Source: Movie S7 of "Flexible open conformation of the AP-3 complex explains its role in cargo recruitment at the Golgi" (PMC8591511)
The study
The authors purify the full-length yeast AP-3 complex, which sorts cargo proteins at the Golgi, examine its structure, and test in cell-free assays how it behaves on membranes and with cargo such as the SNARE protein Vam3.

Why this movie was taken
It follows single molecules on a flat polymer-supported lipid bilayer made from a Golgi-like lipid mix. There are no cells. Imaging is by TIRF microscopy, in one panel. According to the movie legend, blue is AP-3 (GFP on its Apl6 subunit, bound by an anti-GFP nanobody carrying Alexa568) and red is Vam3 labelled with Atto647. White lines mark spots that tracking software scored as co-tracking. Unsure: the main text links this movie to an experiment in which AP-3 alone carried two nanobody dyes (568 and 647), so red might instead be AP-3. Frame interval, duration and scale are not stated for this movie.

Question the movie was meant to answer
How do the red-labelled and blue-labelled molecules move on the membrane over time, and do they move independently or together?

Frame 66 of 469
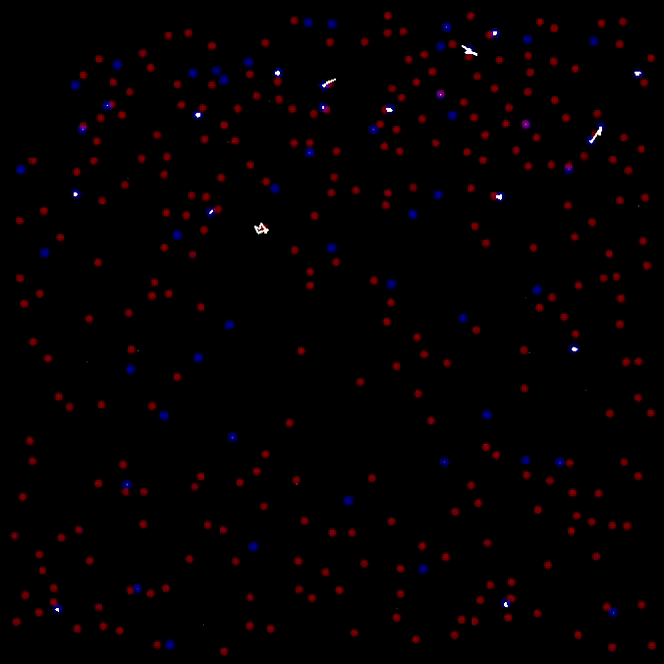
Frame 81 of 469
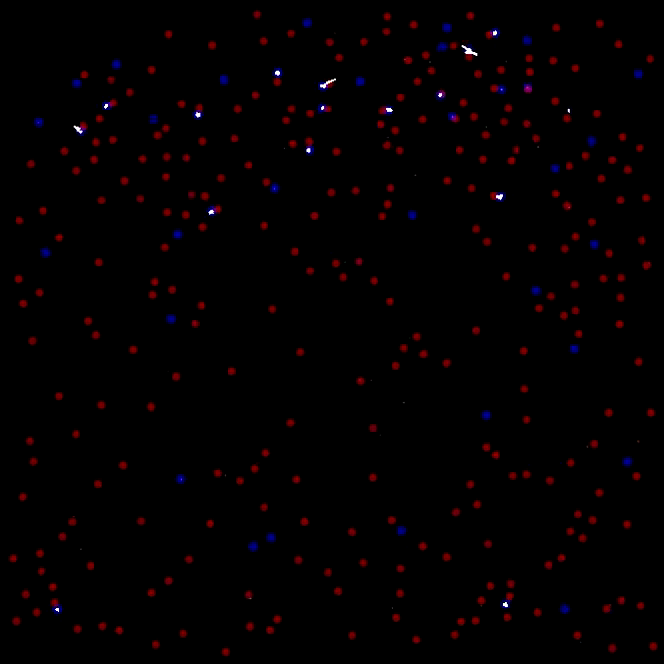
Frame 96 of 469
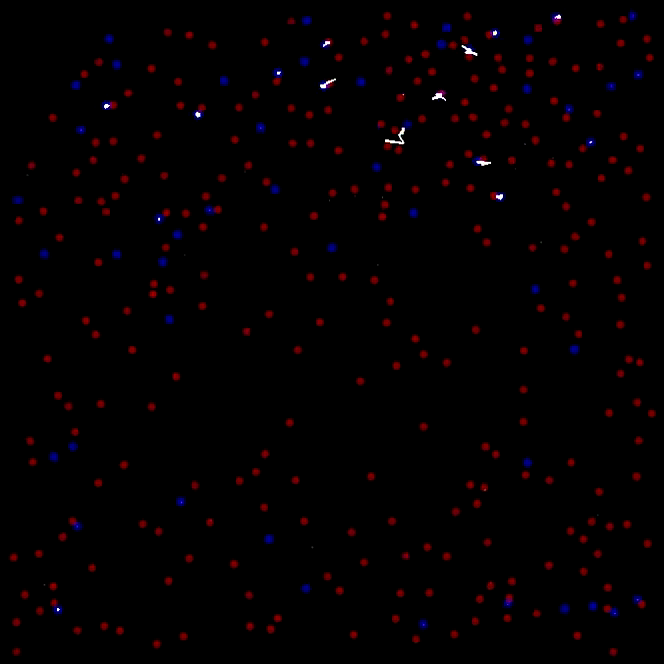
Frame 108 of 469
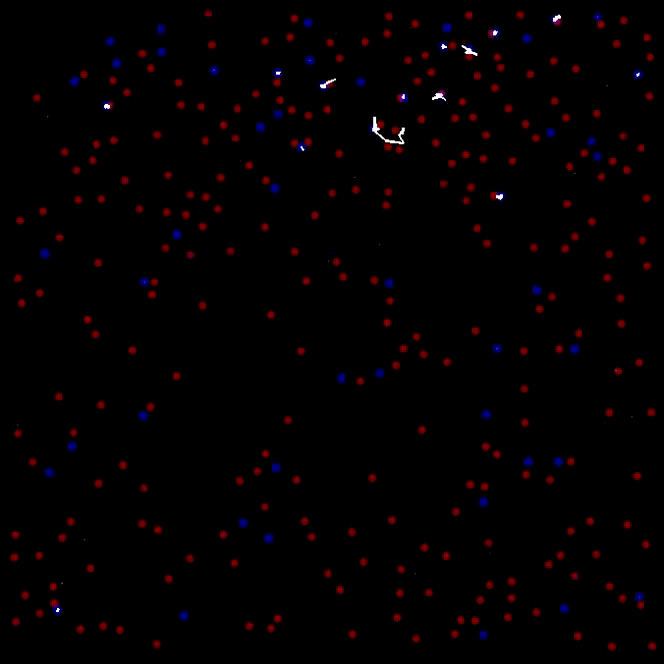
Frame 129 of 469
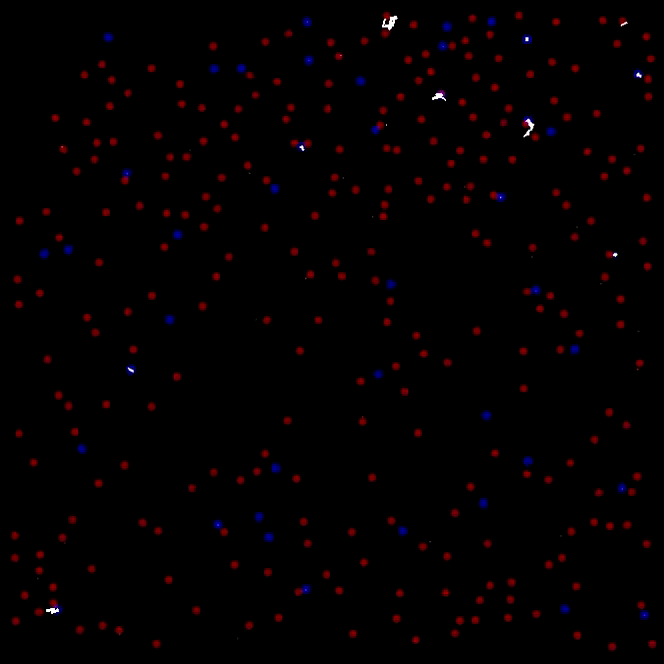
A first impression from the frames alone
A lone AP-3 site is scored as co-tracking at least twice with no visible 647 partner. Seen: AP-3 occupies this site in most sampled frames from 54 to 469 (for example 66, 81, 94, 144, 174, 214, 248, 268, 304, 333, 415, 442, 469), with gaps. The nearest 647 spots are several spot widths away. The site still carries a co-tracking mark at frames 321 and 469; the notes recorded only the second. Inference: either 647-labelled molecules are left out of the spot display, or the co-tracking test scores a stationary AP-3 with no partner. The first would mean the displayed spots under-report 647. The second would give a false-positive rate for compact co-tracks. Persistence without a visible partner also suggests that AP-3 has its own anchor.

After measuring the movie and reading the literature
Co-tracking marks with no partner on screen
One stationary AP-3 spot is twice marked as moving with a red partner although no red spot is ever drawn near it, probably because the scoring used red-channel detections that the movie does not draw; the raw images needed to prove this are not in the file.

The test that would settle the cause cannot be run: the movie shows rendered positions, not raw 647 images, and the authors' linked tracks are not available. What follows on cause is inference.

The observation itself holds. A nearly motionless blue AP-3 spot is drawn at one site in 297 of 469 frames. It carries co-tracking marks over frames 320-329 and 458-469 and single white dots at other times. A red spot lies within 10 px in 0 of 469 frames. Red under the blue is essentially zero, while the same measure plainly finds true overlaps. A lag or displaced mark does not explain it.

The site is one of a few: 6 of 116 compact marks, at four sites, lack a drawn partner, though two of those sites briefly have red nearby at other times. Small dots on lone AP-3 are commoner, 5.2% of frames against 0.12% of empty windows.

Of the reader's two alternatives, undrawn red-channel detections fit better. Marking depends steeply on drawn red (89% of blue with red within 4 px, 3% at 13-14 px), and tracks with red are marked 88 of 133 times against 5 of 255 for lone ones. Dotted lone AP-3 also has red drawn in adjacent frames more often, 18% against 5%, and the difference survives matching by site. Against this, 333 of 699 dotted lone frames have no red within 20 frames, and this site never has any. Here light leaking from Alexa568, or a residual false-mark rate near 2%, remains possible.

The reader's proposed shift test raises a separate caution. My simple rule finds 116 blue-red runs, and 85-120 after shifting one channel. By track the excess is 87 against 73 +/- 8 at 9 px, and 16 against 10.2 +/- 1.6 at 4 px; injected true pairs are recovered. Many compact co-tracks could be neighbouring immobile molecules, but some excess is real, and this is not the authors' scorer. Co-moving pairs were not tested.

A special AP-3 anchor is not supported. Of 56 AP-3 sites held for at least 100 frames, 29 are almost always without drawn red, and in Movie S6, described without Vam3, 51% of starting spots are still occupied at frame 451 against 1% for shifted positions. Movie S5 was too sparse to score. The paper already reports cargo-free binding.

The paper's text, Fig. 7 and supplements do not discuss partnerless marks. Density-dependent false co-localisation is known (PMC11236984). This is a display and scoring matter in one movie, not new biology.

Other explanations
1. Alexa568 leaking into the 647 channel. About 20% for this site, a sub-case of undrawn detections included in the 65%. For: always on the blue spot, never a separately drawn red. Test: rendered blue is not brighter there (median 113 versus 108; 82 in marked frames, where white covers part of the spot). The test is weak because rendered amplitude is nearly constant.
2. The scorer accepts partnerless stationary AP-3. About 15%. Against: 5 of 255 lone tracks marked versus 88 of 133 with red. For: a low residual false-mark rate of about 2% of lone tracks is exactly what these numbers would also look like.
3. Linking to a red spot about 20 px away. About 10%. For: a transient red appears up-left at 319 and 458, and white on lone blue is higher at 16-30 px (6.5%) than at 13-16 px (3.0%; difference interval 1.3-5.5 points). Against: no such link distance is seen in other compact marks.
4. Time lag or constant displacement between layers. About 3%. Blue matches best at lag 0 (0.956); partner offsets point in all directions; no red is drawn at the site at any time.
5. Drawing or identity bug. About 7%, untestable.
Separate finding, chance proximity: my rule on drawn spots (red within 9 px for at least 8 consecutive frames) gives 116 runs, against 85-120 in 8 space shifts and 94-113 in 4 time shifts (time shifts do not break immobile pairs). By track, 87 versus 73 +/- 8 at 9 px and 16 versus 10.2 +/- 1.6 at 4 px, so some real excess remains, clearest at 4 px. Injecting 52 true pairs gave 129 and 66. This is not the authors' scorer.
AP-3 'own anchor': not supported as special to this site. 29 of 56 blue sites held for at least 100 frames have red in under 10% of frames; unlabelled Vam3, lipid binding and sticking are not separated.

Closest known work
Nearest opened: PMC11236984 (passages). Same: single-molecule co-localisation yields false-positive pairs that rise with density, and alternating excitation is used against bleed-through. Differs: live-cell receptors; no marks lacking a drawn partner. What is left as new is only a count for this one movie (6 of 116 compact marks).
PMC10356854 (opened, passages): rejects immobile molecules and co-localisations under 10 frames because random motion gives those. Same caution, other system.
PMC8591511 (source, opened): same movie, no false-mark rate or undrawn detections reported.
PMC8117407 (tried, not in the open collection). PMC13178560 (search abstract only): AP3:ARF1 coats, not tracking.

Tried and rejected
Time lag and constant channel offset: rejected. Red hidden under blue or white: rejected with a positive control. Brighter blue as a sign of leakage: not seen, weak test. Dots tied to the first frames of a blue track: not so, 4.2% in the first frame and 5.7-6.0% later. S5 persistence: the automatic detector picked noise (kept 5%, shifted 6%), so it gives no answer; a few bright spots are visible by eye. S6: 51% of frame-1 spots still occupied at frame 451 versus 1% shifted. S8 and S9 carry one colour only.

